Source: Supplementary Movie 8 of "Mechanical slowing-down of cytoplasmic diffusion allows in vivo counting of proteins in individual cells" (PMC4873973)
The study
The authors build a microfluidic platform, MACS (microfluidics-assisted cell screening), for imaging live cells taken directly from liquid culture. Cell suspension is driven by air pressure through a channel about 8 µm high at its rounded top. Above the channel, a flexible PDMS membrane can be pushed towards the glass coverslip by pressurising a second, crossing channel. Flow pressure and valve pressure are switched on and off separately. Most of the work uses Escherichia coli; the authors also tried other cell types in the device.

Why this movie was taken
It is a test of the device with fission yeast, Schizosaccharomyces pombe. Single panel, greyscale, bright cells on a dark background, consistent with fluorescence; the strain, fluorescent label and valve settings are not stated for this movie. The view should lie under the membrane where the two channels cross. The movie is in real time; the frame interval is not given. Effective magnification 250×, 512 × 512 pixels, probably about 64 nm per pixel (the value given for the standard set-up). No scale bar or clock in the frames seen.

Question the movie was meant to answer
How do S. pombe cells behave in this device while it is operated?

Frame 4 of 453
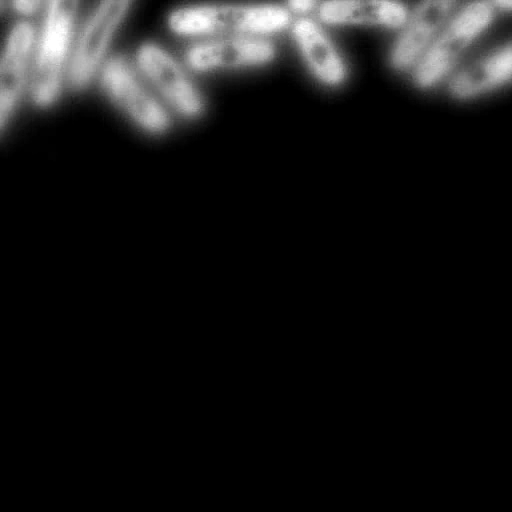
Fission yeast are rod-shaped walled cells that grow at their tips and divide by building a septum across the middle. The stiff wall, inflated by turgor, holds each rod's shape, and S. pombe is typically 3–4 µm wide, far thicker than E. coli. In this device, pressure-driven flow carries the cells while a flexible membrane can narrow the space above the glass. The experiment therefore probes whether these large, rigid cells are carried, held or excluded as flow and gap height change. Over a real-time recording, movement would mainly reflect fluid and mechanical forces, because growth and division take hours.

At this moment the cells are crowded along one side of the field, several lying in side-by-side contact, while the rest is empty. The crowd has been edging inward since the first frame, by roughly half a rod length, and no cell has run ahead of it. The likeliest reason is that the membrane is lowered and the gap beyond the front is still too shallow for the rods. The rods keep smooth outlines and rounded tips, with no obvious bursting. Their signal fills much of the cytoplasm but spares dark spots, many near mid-cell, probably the nucleus, vacuoles or other organelles that exclude the unidentified label. Some cells are sharp and others blurred or overlapping, so they probably sit at different heights rather than being pressed into one plane.

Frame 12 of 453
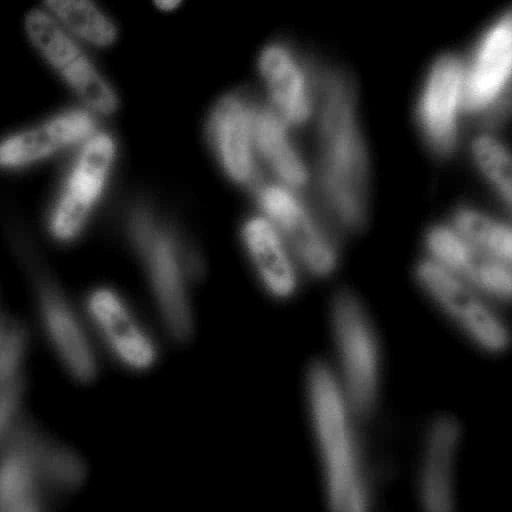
The yeast are released: the pack first creeps forward together, then breaks up and is swept through the space it had been kept out of. The front cells initially advance while largely keeping their neighbours, as expected if the membrane lifts gradually and the line where the gap just fits a rod moves inward. This supports exclusion by a shallow gap over a chance pack edge. Once clearance is probably sufficient, flow drags rods apart within a few frames, and cells now lie across most of the field.

The long, faint or bent shapes are rods smeared by movement during the exposure, not stretched cells. Sharp rods beside them must be moving more slowly, perhaps near the glass or still touching a surface, where flow is slower. Some cells still travel or rest in clusters, so contacts do not all separate at once. The sharp cells keep smooth outlines and internal dark spots, with no visible bursting; one has a thin line across its middle, possibly a septum.

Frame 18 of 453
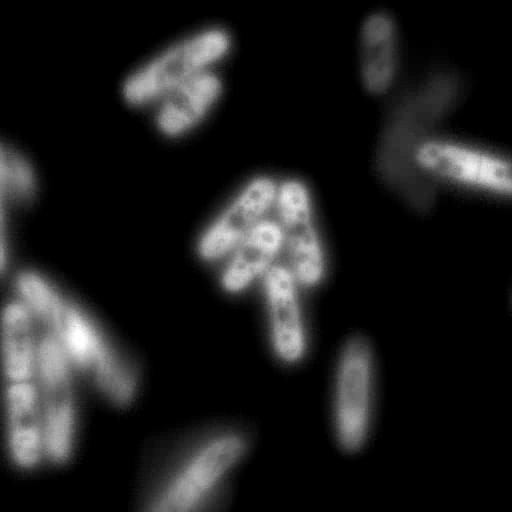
Flow is now sorting the yeast into cells that travel and cells that are temporarily held. Some rods and small groups pause while blurred neighbours stream past, then are carried off. Later, a four-cell cluster stays in place with almost unchanged contacts. Its end cell first swings roughly into line with the streaks of the passing cells, as a rod gripped at one end would when drag turns the rest.

The held cells are probably touching the glass or lightly wedged between it and the membrane; adhesion and wedging cannot be separated here. Because some cells still pass freely, the gap is not closed to all of them. A short rod above the cluster pivots and settles, and a longer rod then appears alongside it, probably caught against it.

The held cells keep smooth outlines and internal dark spots, so there is no visible damage. A few rods elsewhere have lines across them, consistent with septa formed before this brief recording.

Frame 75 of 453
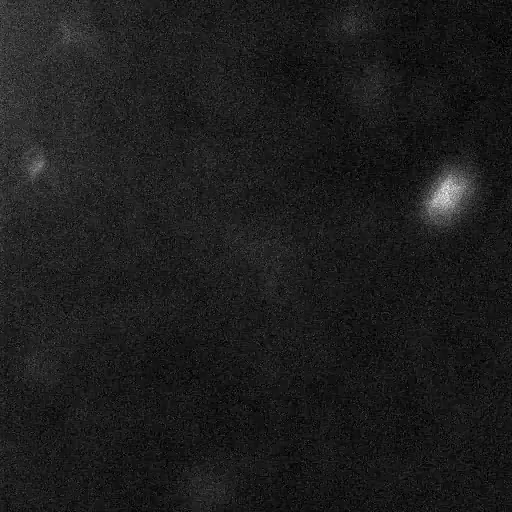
The yeast go from flowing to trapped, then are flushed away. The four-cell cluster collects more rods against it, breaks loose and is swept off, and new rods pile against one another while neighbours still streak past. At about frame 39 nearly all motion stops from one frame to the next and the raft stays put, so the gap has probably closed and flow has stopped. The cells then sharpen into one plane as the membrane presses on them. The raft still adjusts slowly: inner rods pivot and close spaces between them, perhaps pushed by further squeezing.

Flattening resolves one large, round dark body near the middle of most rods among smaller ones. The large one is probably the nucleus and the small ones vacuoles. In one bright rod this central body begins ragged and becomes a smooth disc as the squeeze goes on; pressing may separate the nucleus from overlapping vacuoles or smooth its creased surface. Brightness differs between cells, probably reflecting label level.

Release is sudden. At frame 71 the rods are in almost the same places but narrower, by about 13% in one that stands alone, as expected if the membrane lifts and they spring back towards a rounder section. One frame later all are gone. The broad faint smear at frame 74 is probably cells passing too fast to resolve. A small object that was already in place as the squeeze eased remains, so it is attached to a surface. No cell visibly burst while held.

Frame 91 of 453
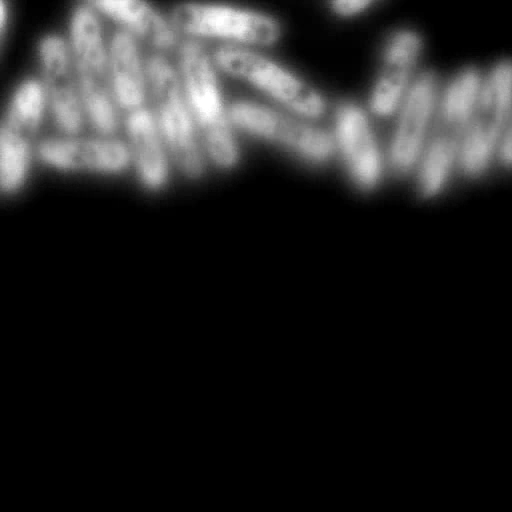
The yeast are entering the region under the membrane again, this time as a connected front, repeating the exclusion and slow admission seen at the start. At first the region holds no cell that can be resolved, though a broad faint smear at frame 79 suggests cells still rushing through. The faint objects hold their positions, so they are probably stuck to a surface, and the brightest one blurs further until about frame 80, which would fit a membrane lifting out of focus. The gap must then have narrowed again, because a packed row of rods arrives and does not stream through. The attached object, where it shows just ahead of the pack, is slender once more, as expected if the membrane has come back down.

The pack advances by roughly a quarter of a rod length per frame. Its edge is fairly even and no cell runs ahead, as expected if flow presses rods against the limit where the gap just admits their width, while that limit retreats inward. In an E. coli movie from the same study, a similar creeping front appears in the state labelled half-open, so this is probably the loading step of the cycle rather than full opening.

Many rods keep their neighbours, but the pack also rearranges. Two rods lying along the front tilt into the space between the flanking groups, and an oblique front rod turns parallel to the edge. Outlines stay smooth, with no visible bursting.

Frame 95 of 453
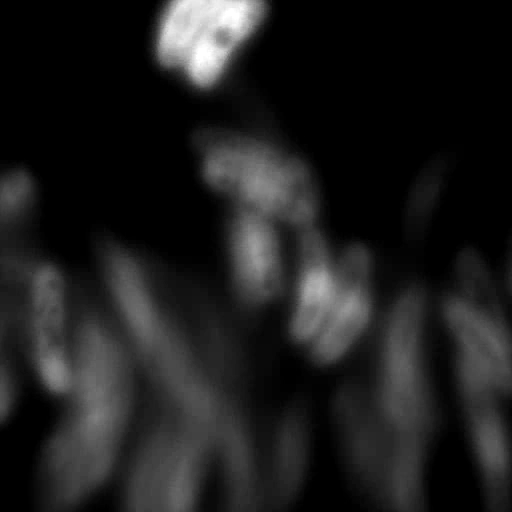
The packed yeast cross from slow, shared advance into open flow, completing a second release much like the first. The front moves further with each early step, and its middle bulges ahead of the flanks. Gaps then open behind it, and rods smear as they are swept into the empty region. Once the rising membrane clears the rods, fluid drag probably outweighs their contact with surfaces and neighbours. The rod lying along one flank turns obliquely as the pack loosens, probably under uneven pushing and drag.

Release is not simultaneous. An oblique rod just behind the front stays sharp and almost still while its neighbours leave, and by the end it is no longer at that spot. It probably touched the glass, where flow is slow, though wedging is possible. Small groups still move or pause together, so some contacts outlast the pack. Streaking spreads each moving rod's signal, so dimming here need not mean label loss. No bursting is visible in the sharp cells.

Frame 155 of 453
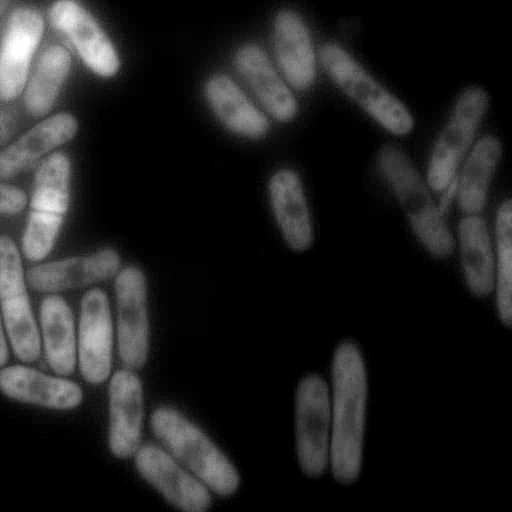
The yeast go through a fuller trapping cycle, and now the squeeze begins to ease. Rods stream and jam until about frame 122, then nearly all motion stops from one frame to the next, as in the first trap. The squeeze that follows is slower: over the next ten frames a short isolated rod widens by about 9% while the internal bodies become crisp, as expected when the membrane presses the cells into one thin layer. Small adjustments accompany it, with one short rod drifting and turning until it lies against a neighbouring pair. That rod's central body begins irregular and becomes round, repeating the change seen in the first trap.

Now the same rods, almost unmoved, are visibly narrower, the isolated one by about 16%, and their vacuoles blur. Defocus alone should not narrow a cell, so this supports real, at least partly reversible flattening: turgor and the elastic wall probably restore the rounder cross-section as the membrane lifts. In other work, S. pombe turgor is about 1 MPa, held by a wall with a modulus of about 50 MPa (PMC10274794). One dim rod blurs at one end, so it may be tilting off the glass. Flow has not yet carried the group away.

While flattened, the septated cell shows one large dark body on each side of its septum, strengthening the nucleus reading: it probably divided its nucleus before this recording. No bursting is visible.

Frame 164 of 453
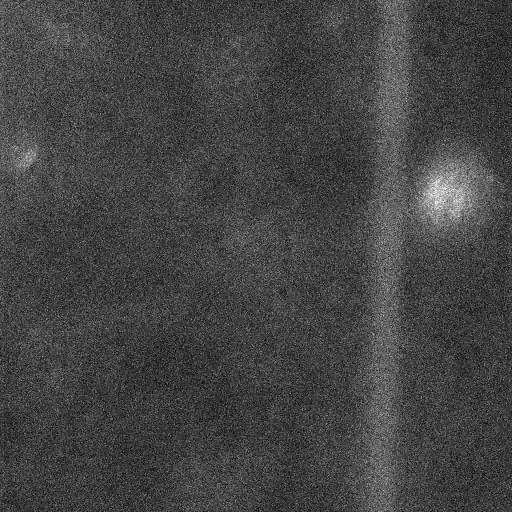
The yeast lose their hold and are flushed out together: rods plainly narrowed in one frame are all gone in the next, just as in the first release, so the departure again falls between frames. No obvious cell remnants mark where the rods lay, so nothing suggests they burst or stuck firmly.

A bright sliver that lay between two held rods stays put, so it is attached. The same object, at the same place, was left behind by the first flush, so it is not a remnant of this group; it may be older debris. It again swells into a diffuse blur with little sideways shift. The likeliest reason is that it sits on the membrane and rises out of focus with it, so the gap probably keeps opening after the cells leave.

Flow is now fast. A streak about one rod wide crosses the whole field, probably a single yeast carried lengthwise during one exposure. Broader, fainter bands in earlier frames fit cells travelling farther from focus. In an E. coli movie from the same study, similar streaks appear in the state labelled open. Display rescaling makes these weak signals visible.

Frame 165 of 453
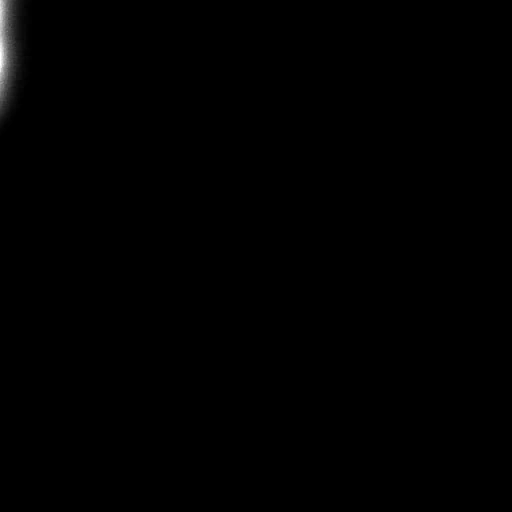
A yeast cell, or the edge of a small group, now reaches the border of the region, while the rest holds no cell bright enough to see. Unlike the field-long streak one frame earlier, this signal ends in a rounded edge inside the field, so its source crossed much less distance during the exposure. It could be a rod moving more slowly, perhaps near a surface, or the first part of a new pack. Flow may also have slowed, but one partly visible object cannot tell these apart. Its soft margin fits defocus, some movement or both, and no nucleus, vacuole or septum can be made out.

The attached sliver has probably not been washed away. The display has rescaled to the much brighter arrival, which would hide weak signals, so its disappearance says nothing about adhesion or further membrane movement.

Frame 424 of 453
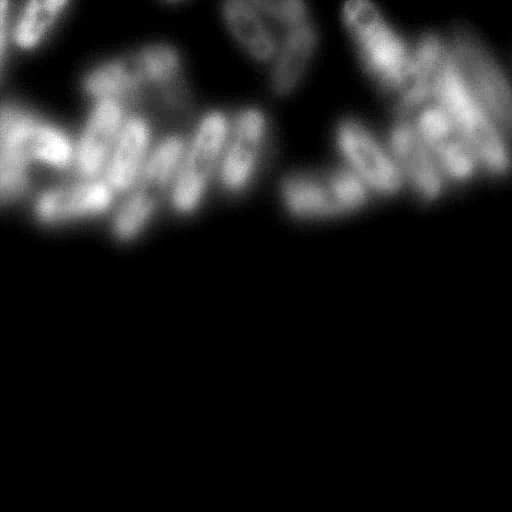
The yeast have been through three more rounds of loading, squeezing and flushing, and a sixth pack is now creeping in. Each round follows the earlier ones: a packed front edges inward, breaks into streaming and jamming rods, and is arrested almost at once, near frames 207, 291 and 375. The held rods sharpen into one layer, large and close-packed in the second of these rounds, and are released near frames 239, 322 and 406. Arrests come every 84 frames, so the device, not the cells, sets the rhythm. An isolated rod narrowed by about 17% as the first of these squeezes eased, so flattening again reversed at least partly.

Flushing was less complete than before. One or two rods stayed behind each time, sharply visible near the upstream side while everything else was swept off. Surface adhesion probably held them, since neighbours left at once. It was reversible: a bright rod left at frame 323 held while the next pack broke around it, was nudged and turned, then was carried away about 23 frames later.

Now the new pack lies in two groups with empty spaces behind, and nothing is ahead of its front. It has moved inward in every frame since it appeared, without any cell running free, which fits a gap limit that retreats. Many rods in the two groups lean in opposite directions, perhaps because flow spreads sideways around the narrowed gap. Their soft, overlapping outlines suggest different heights rather than full flattening. No bursting is visible.

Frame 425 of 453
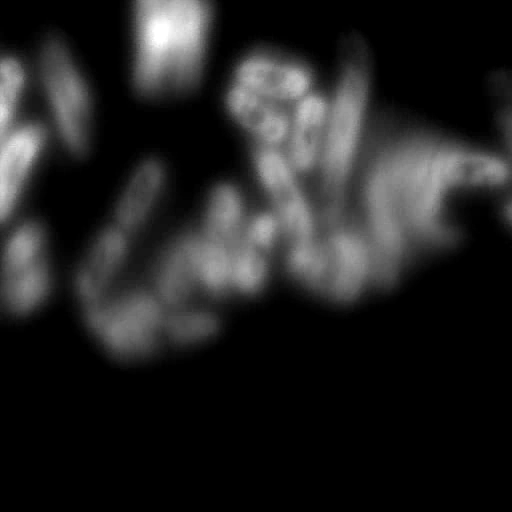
The loose yeast pack is now moving faster into the empty region and losing its order, the start of another break-up into open flow. The front advances by about a cell length or more in one frame, and its side-by-side rows give way to a ragged, gapped crowd whose rods cannot be matched one to one. A rising membrane probably lets rods pass where they were held back, while flow pushes from behind; a rise in flow pressure alone could contribute. This pack was already loose, so fewer contacts may have held it together than in the denser packs that crept forward first.

Drag acts unevenly. Rods entering behind the front are smeared along the flow, while a nearby trio of short rods stays sharp enough to show internal dark bodies. Its rods lie mostly flat and partly overlap, one across the flow and the others at angles to it. On one flank, a curved, fan-like smear suggests one or more rods swinging during the exposure, perhaps around a held end. No bursting is visible.

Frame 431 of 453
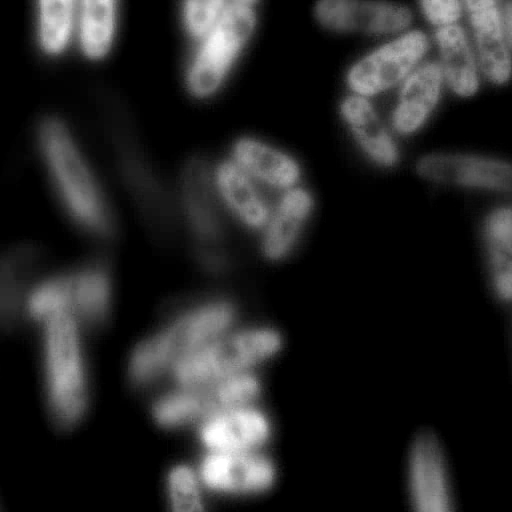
The yeast are now streaming through an open gap, with attachment to surfaces and neighbours deciding which rods lag. The trio of short rods slides downstream by about a rod length in two frames, turning as a bright pair and a clump press past it. It then holds its place for several frames, shifting again only late, while blurred cells pass beside it. It is probably touching the glass or lightly wedged.

The bright side-by-side pair is carried in with the dim clump, turns crosswise, and halts as the clump is swept off. A second clump then catches against the pair, and both shift downstream, so a slow cell group can seed a brief jam until drag pushes it on. Matching brightness may mean recent sisters, but this is a guess.

Upstream, another group enters slowly and sharpens enough to show nuclei and vacuoles. Fast smears persist, so full trapping has not resumed, and no bursting is visible.

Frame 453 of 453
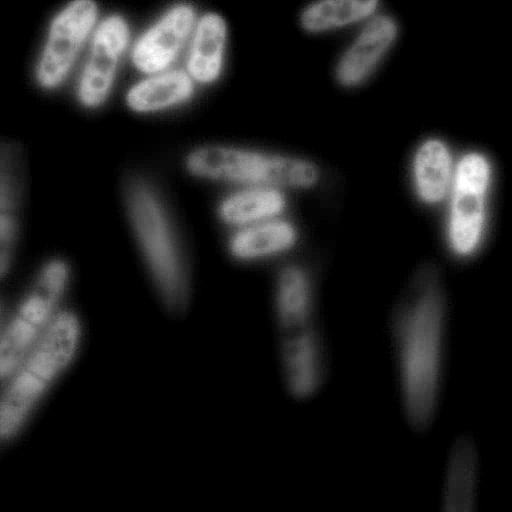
The yeast keep streaming to the end of the recording, so the gap stays open to them and contact mainly decides which ones lag. The earlier trio shifts downstream together and is soon gone. A group beside the upstream pair slows and sharpens into a compact three-rod cluster, and a passing rod lodges against it and then slips off. The cluster itself slides downstream in steps with its contacts largely kept, and leaves near the end. Another trio shifts downstream largely intact before it too leaves, and two rods joined end to end, probably separating sisters, linger for several frames and go. Such repeated holding and release suggests weak, reversible contact rather than firm adhesion.

The upstream pair creeps only about half a cell length and tilts, probably sliding or rolling along a surface, while rods nearby blur past; late on, three more rods creep in and settle beside it. A bright pair near the opposite flank also lingers, briefly catching two rods. A fan of curved smears mid-field suggests a cluster rotating as it travels.

Rods with cross-walls probably carry septa formed before recording. Full trapping has not returned, and the cells seen sharply still have smooth outlines and distinct nuclei and vacuoles, with no visible bursting, though this cannot establish long-term viability.

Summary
Fission yeast are stiff-walled, turgor-inflated rods. Whether they are excluded, carried or held here probably depends on gap height, flow drag and contact with surfaces and neighbours. No clock or interval is given, so times are frame numbers. The movie repeats one cycle every 84 frames. A packed front creeps into an almost empty region (frames 1–9, 85–93 and four later times), then breaks into streaming rods that cluster and jam. Motion then stops abruptly and the rods are pressed into one layer, about frames 39–71, 123–155, 207–239, 291–322 and 375–406. As the squeeze eases the rods narrow, and a frame later nearly all are gone. The first two flushes left no resolved cell; each of the next three left one or two. A sixth pack enters from frame 419, breaks up at frame 425, and streams with brief jams to frame 453. No bursting was visible.

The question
The movie answers this mostly. S. pombe cells can be loaded, held in one focal plane and flushed out, in five complete cycles and without visible damage. Trapping is best just before frames 71 and 155, when nuclei, vacuoles and a septum become distinct. The departure itself falls between frames. Flushing is nearly but not always complete: rods left at frames 240, 323 and 407 were probably stuck to a surface, and one was carried off during the next loading. Valve and flow settings are not shown, so the link to membrane position is inferred, but an E. coli movie from the same study, labelled half-open, closed and open, shows the same sequence. Survival, growth and division after squeezing are not tested.

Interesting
First, three isolated held rods narrowed by about 13–17% when the squeeze eased (frames 71, 155, 239), suggesting elastic recovery of the wall under turgor. In other work turgor is about 1 MPa and the wall modulus about 50 MPa (PMC10274794). I am fairly confident of the flattening, less so of full recovery. Measuring width in three dimensions at known valve pressures, in normal and high-osmolarity medium, would test turgor's role.

Second, rods repeatedly formed side-by-side groups that moved or stopped together (frames 18, 431, 453), and a few single rods resisted flushing. This could reflect weak wall adhesion, or only crowding and drag for the groups. I am unsure. Changing cell density and flow, coating the surfaces, or comparing flocculation mutants, would separate these.

Third, in at least two rods the central dark body, probably the nucleus, began irregular and became a smooth disc during the squeeze (frames 42–55 and 122–140). Pressing could smooth a creased nucleus, or just separate it from overlapping vacuoles and bring it into focus. The change is clear, but its cause is not. A nuclear envelope marker and a vacuole dye such as FM4-64, followed in the same cells before, during and after compression, would test this.

